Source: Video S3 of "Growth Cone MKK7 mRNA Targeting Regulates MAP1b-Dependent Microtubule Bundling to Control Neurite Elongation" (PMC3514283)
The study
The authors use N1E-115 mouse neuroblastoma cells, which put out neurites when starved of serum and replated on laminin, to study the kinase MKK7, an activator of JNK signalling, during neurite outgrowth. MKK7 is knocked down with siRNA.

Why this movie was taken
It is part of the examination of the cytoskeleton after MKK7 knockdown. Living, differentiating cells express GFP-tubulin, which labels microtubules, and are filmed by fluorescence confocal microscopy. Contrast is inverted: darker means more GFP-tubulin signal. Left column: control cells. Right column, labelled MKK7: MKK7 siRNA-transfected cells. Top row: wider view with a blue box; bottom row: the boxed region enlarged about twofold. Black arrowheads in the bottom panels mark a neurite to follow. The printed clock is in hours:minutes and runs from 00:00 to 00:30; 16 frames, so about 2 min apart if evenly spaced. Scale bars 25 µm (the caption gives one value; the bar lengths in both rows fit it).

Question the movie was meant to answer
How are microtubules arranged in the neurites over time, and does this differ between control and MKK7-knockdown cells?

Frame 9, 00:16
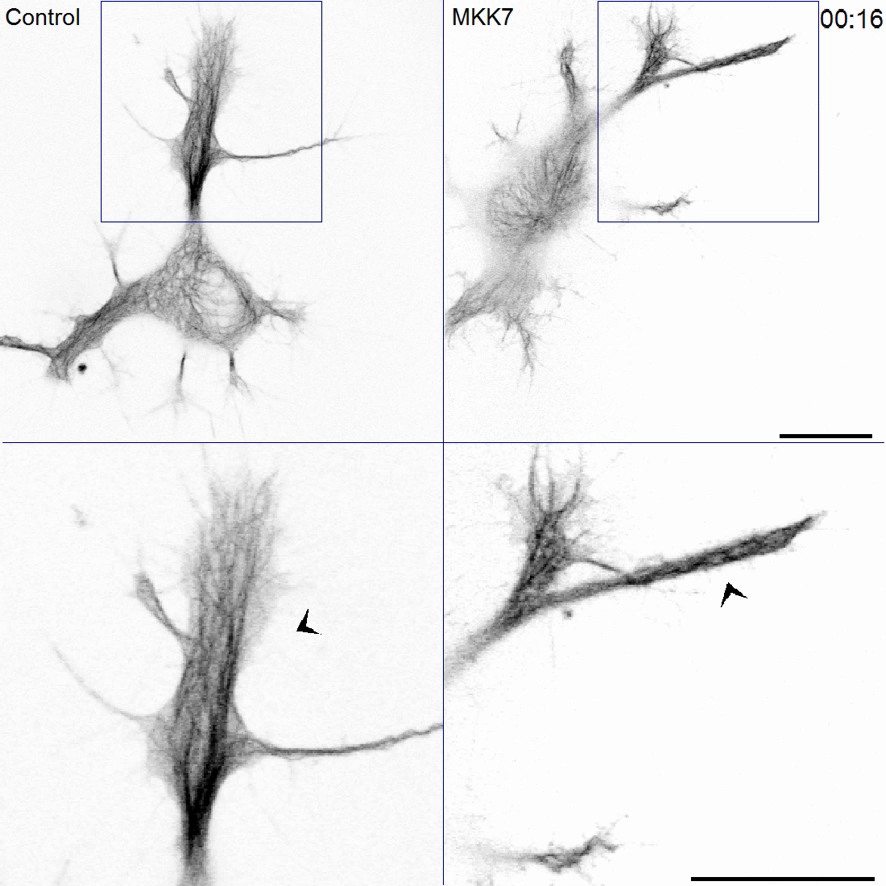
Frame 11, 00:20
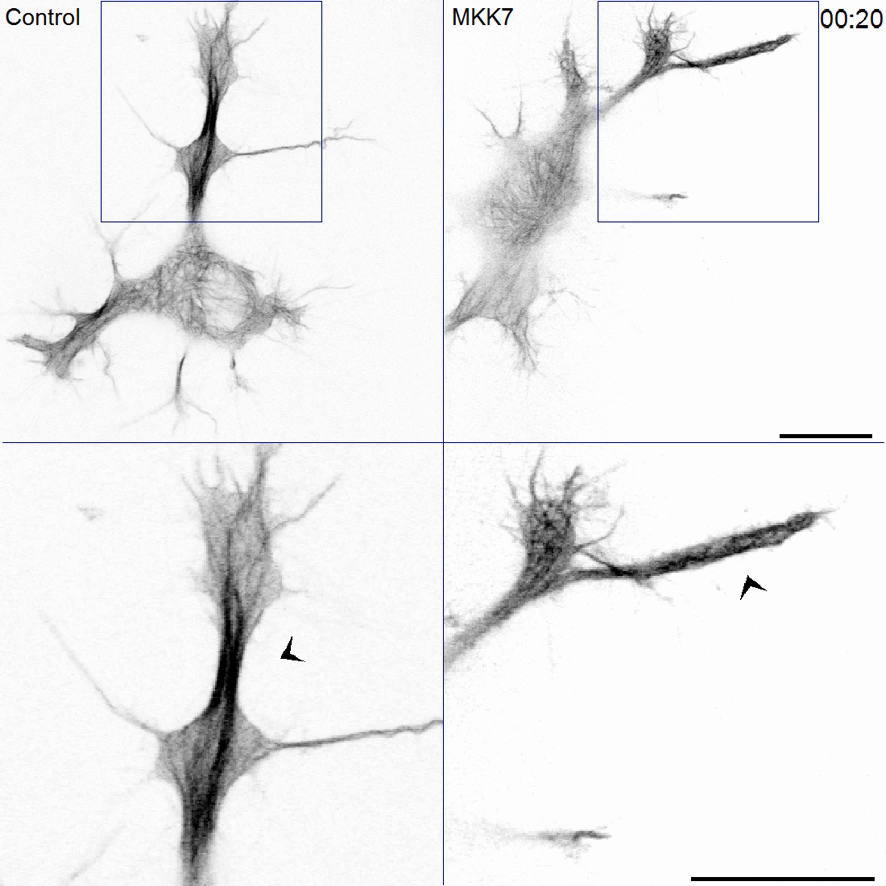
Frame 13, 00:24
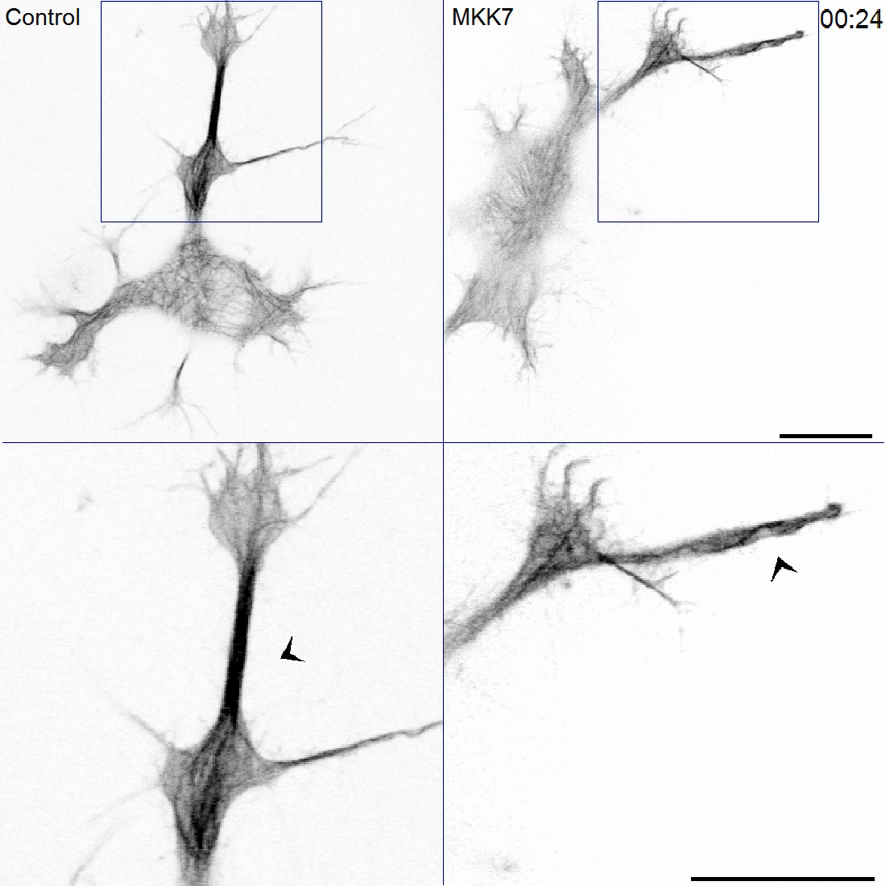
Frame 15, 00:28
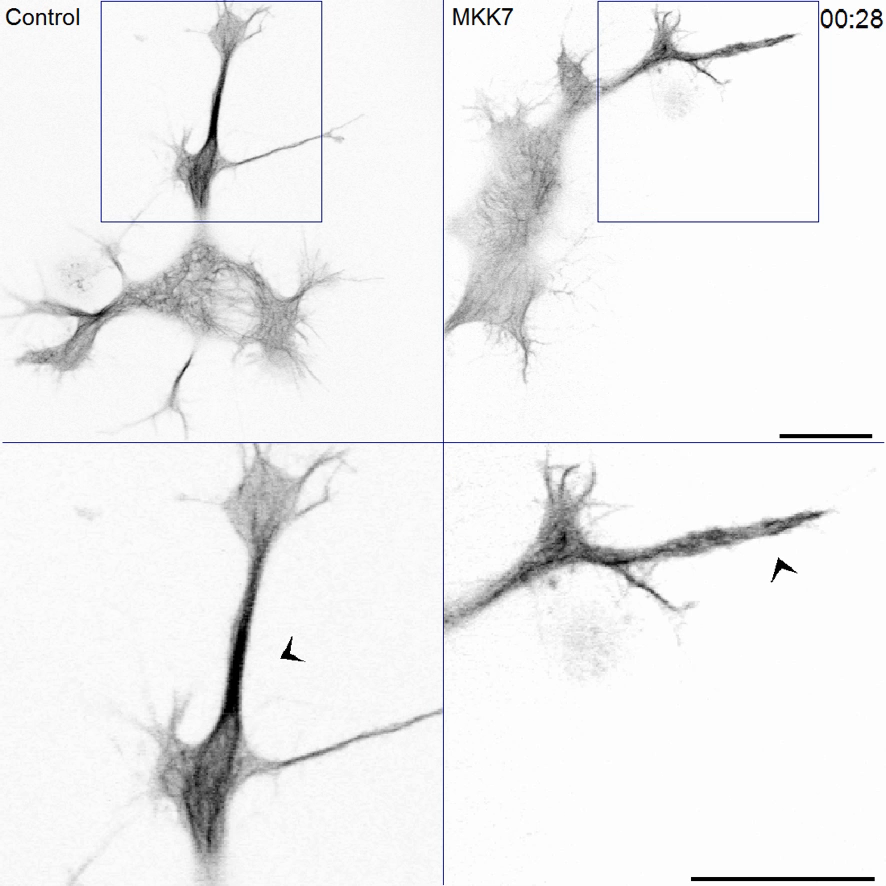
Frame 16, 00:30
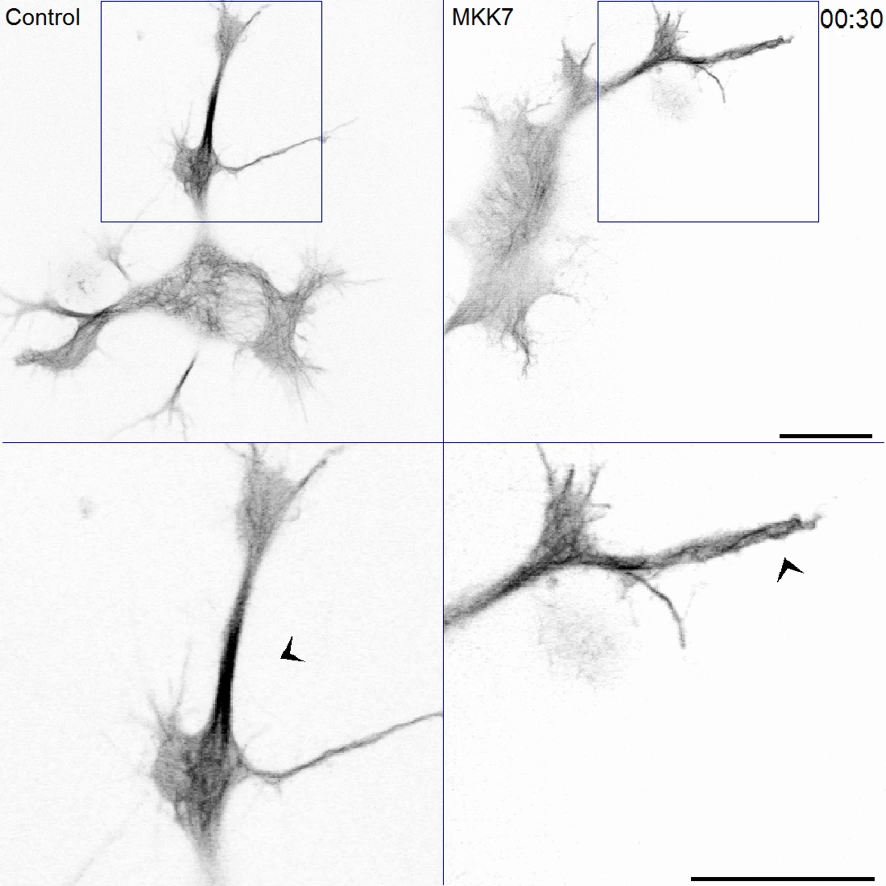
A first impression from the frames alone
A straight bundle turns wavy and its tip curls into hooks and a brief loop once growth stalls. Seen: the shaft is straight and packed at 00:14-00:16, with a twisted outline and wavy strands from about 00:18-00:24. The tip forms a hooked knob at 00:24, a narrow loop at 00:26, a taper at 00:28 and a knobby hook at 00:30, while tip advance ends and slightly reverses. Inference: filaments may keep growing or sliding against a stationary tip, coil around one another, or buckle under contraction. If filaments keep pushing, elongation is limited at the tip and not by microtubule supply.

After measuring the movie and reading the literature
Neurite tips hook or loop around pullback
In one nerve-like cell lacking MKK7, a thin neurite tip briefly hooks and shows a small loop-like gap around the time it begins to pull back, but similar rounded tips appear on two other withdrawing neurites, one of them in the control cell, and the shaft shows no lasting change from straight to wavy.

What cannot be settled comes first. This is one marked neurite in one MKK7-knockdown cell, sampled every 2 min with one label. Growth, sliding, contraction and coiling cannot be separated, and no other movie of the paper shows microtubules.

The neurite begins as a broad, tubulin-filled growth cone that collapses into a thin process by 00:14. The first reader reported a straight shaft turning wavy, with the tip curling into hooks and a loop once growth stalls.

The tip shapes are real in 3 of 4 late frames: a hooked knob at 00:24, an enclosed gap at 00:26 and a double knob at 00:30. The gap lasts one frame and may be two strands crossing. Hooks are not tied to the stall, since curled projections and a bent tip occur while the tip advances. I also looked at two other neurites that withdraw. The knockdown cell's lower neurite carries small rings before it disappears, and a control neurite carries a rounded bulb as it shortens. That makes 3 of 3, including one control, although the control bulb is mostly filled.

A lasting change from straight to wavy is not supported. Strand angle spread falls from 20-30 degrees to about 11-13 by 00:16 and stays at 11-14; a late rise is due to the tip. Against my reading, the shaft is slightly more undulating for one frame at 00:18, when the tip pauses, and one measuring window stays a little above its 00:16 value.

Advance resumes after that pause and reaches its maximum at 00:24, followed by 3.4 um of retraction. The branch junction moves forward too, so the distal segment hardly lengthens after 00:16, which partly agrees with a stalled segment. Tubulin signal in it rises about 8% to 00:20, then falls about 34% while the hooks form. That does not look like filaments piling up, but focus could contribute.

The best reading (inferred, about 60%) is that an already poorly bundled array is squeezed into a neurite without a growth cone and folds at its end around the turn to retraction. The source paper reports curly, bent microtubules and retraction in these cells, scores unbundling and shows wavy bundles in hippocampal neurites, but does not describe tip hooks. Rauch and colleagues described buckled and looped microtubules in collapsing NG108-15 tips. What is left is a detail of timing in one neurite, so I score it low.

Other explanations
1. Growth or sliding against a stationary tip causes buckling (first reader; about 15%). For: the 00:18 undulation coincides with the pause; junction-to-tip length is flat from 00:16 to 00:26; distal signal rises about 8% to 00:20; first hook at maximum extension. Against: undulation does not build up; signal then falls about 34% while the hooks form; hooks also occur during advance. Needed test: comets or speckles. Sliding by frame correlation was tried and was mostly not clearly above flipped nulls.

2. Coiling of strands (about 8%). For: crossing strands and bulging outline in frames 10 and 12-14. Against: no handedness in 2D, no lasting pitch. Needed test: z-stacks.

3. Projection or focus change as the neurite end loses adhesion (about 17%). For: distal shaft dims, shapes last one frame, a nearby thin process swings in frame 16, and the lower neurite fades out altogether. Against: edges stay sharp. Needed test: z-stacks.

Control caveat: 40-64% of control shaft pixels are clipped; clipping the knockdown shaft to 41-76% left its spread at 10.5-12.1 deg, so clipping alone does not explain the control's 3-4 deg.

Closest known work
PMC3705140 (Rauch 2013, opened), nearest: in NG108-15 complete collapse, microtubules bundle, buckle or loop in a bulb at the tip that moves back with the neurite; also discusses polymerisation pressure deforming confined microtubules. Differs: no MKK7 knockdown.

PMC3514283 (source, opened): same cell; bent, unbundled microtubules and retraction; no tip hooks.

PMC6842214 (review, opened): curled microtubules after loss of bundling factors; looped bundles in growth cones; mainly Drosophila.

PMC9635824 (abstract only): retrograde flow of neurite microtubules, relevant to sliding, not tested here.

Left as new: only the time course of hooks in one N1E-115 neurite, with no cause.

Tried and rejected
Lasting straight-to-wavy change: not found with angle spread, centreline SD or width SD; only a one-frame rise at 00:18, a lasting small rise in the 40-120 px window, and a one-frame width rise at 00:26.

Frame-16 rise in angle spread: vanished without the tip.

Width CV rise: includes the tapering tip and a falling mean width; the detrended SD does not rise steadily.

My first statement that distal signal simply falls: corrected, because it first rises about 8% to 00:20. The fixed-window signal in a check rises to 00:22, but shaft moves into that window, so it was not used.

Sliding by correlation: inconclusive.

Hooks as specific to knockdown: weakened by the control bulb.

S2 and S4 as replication: microtubules not visible.

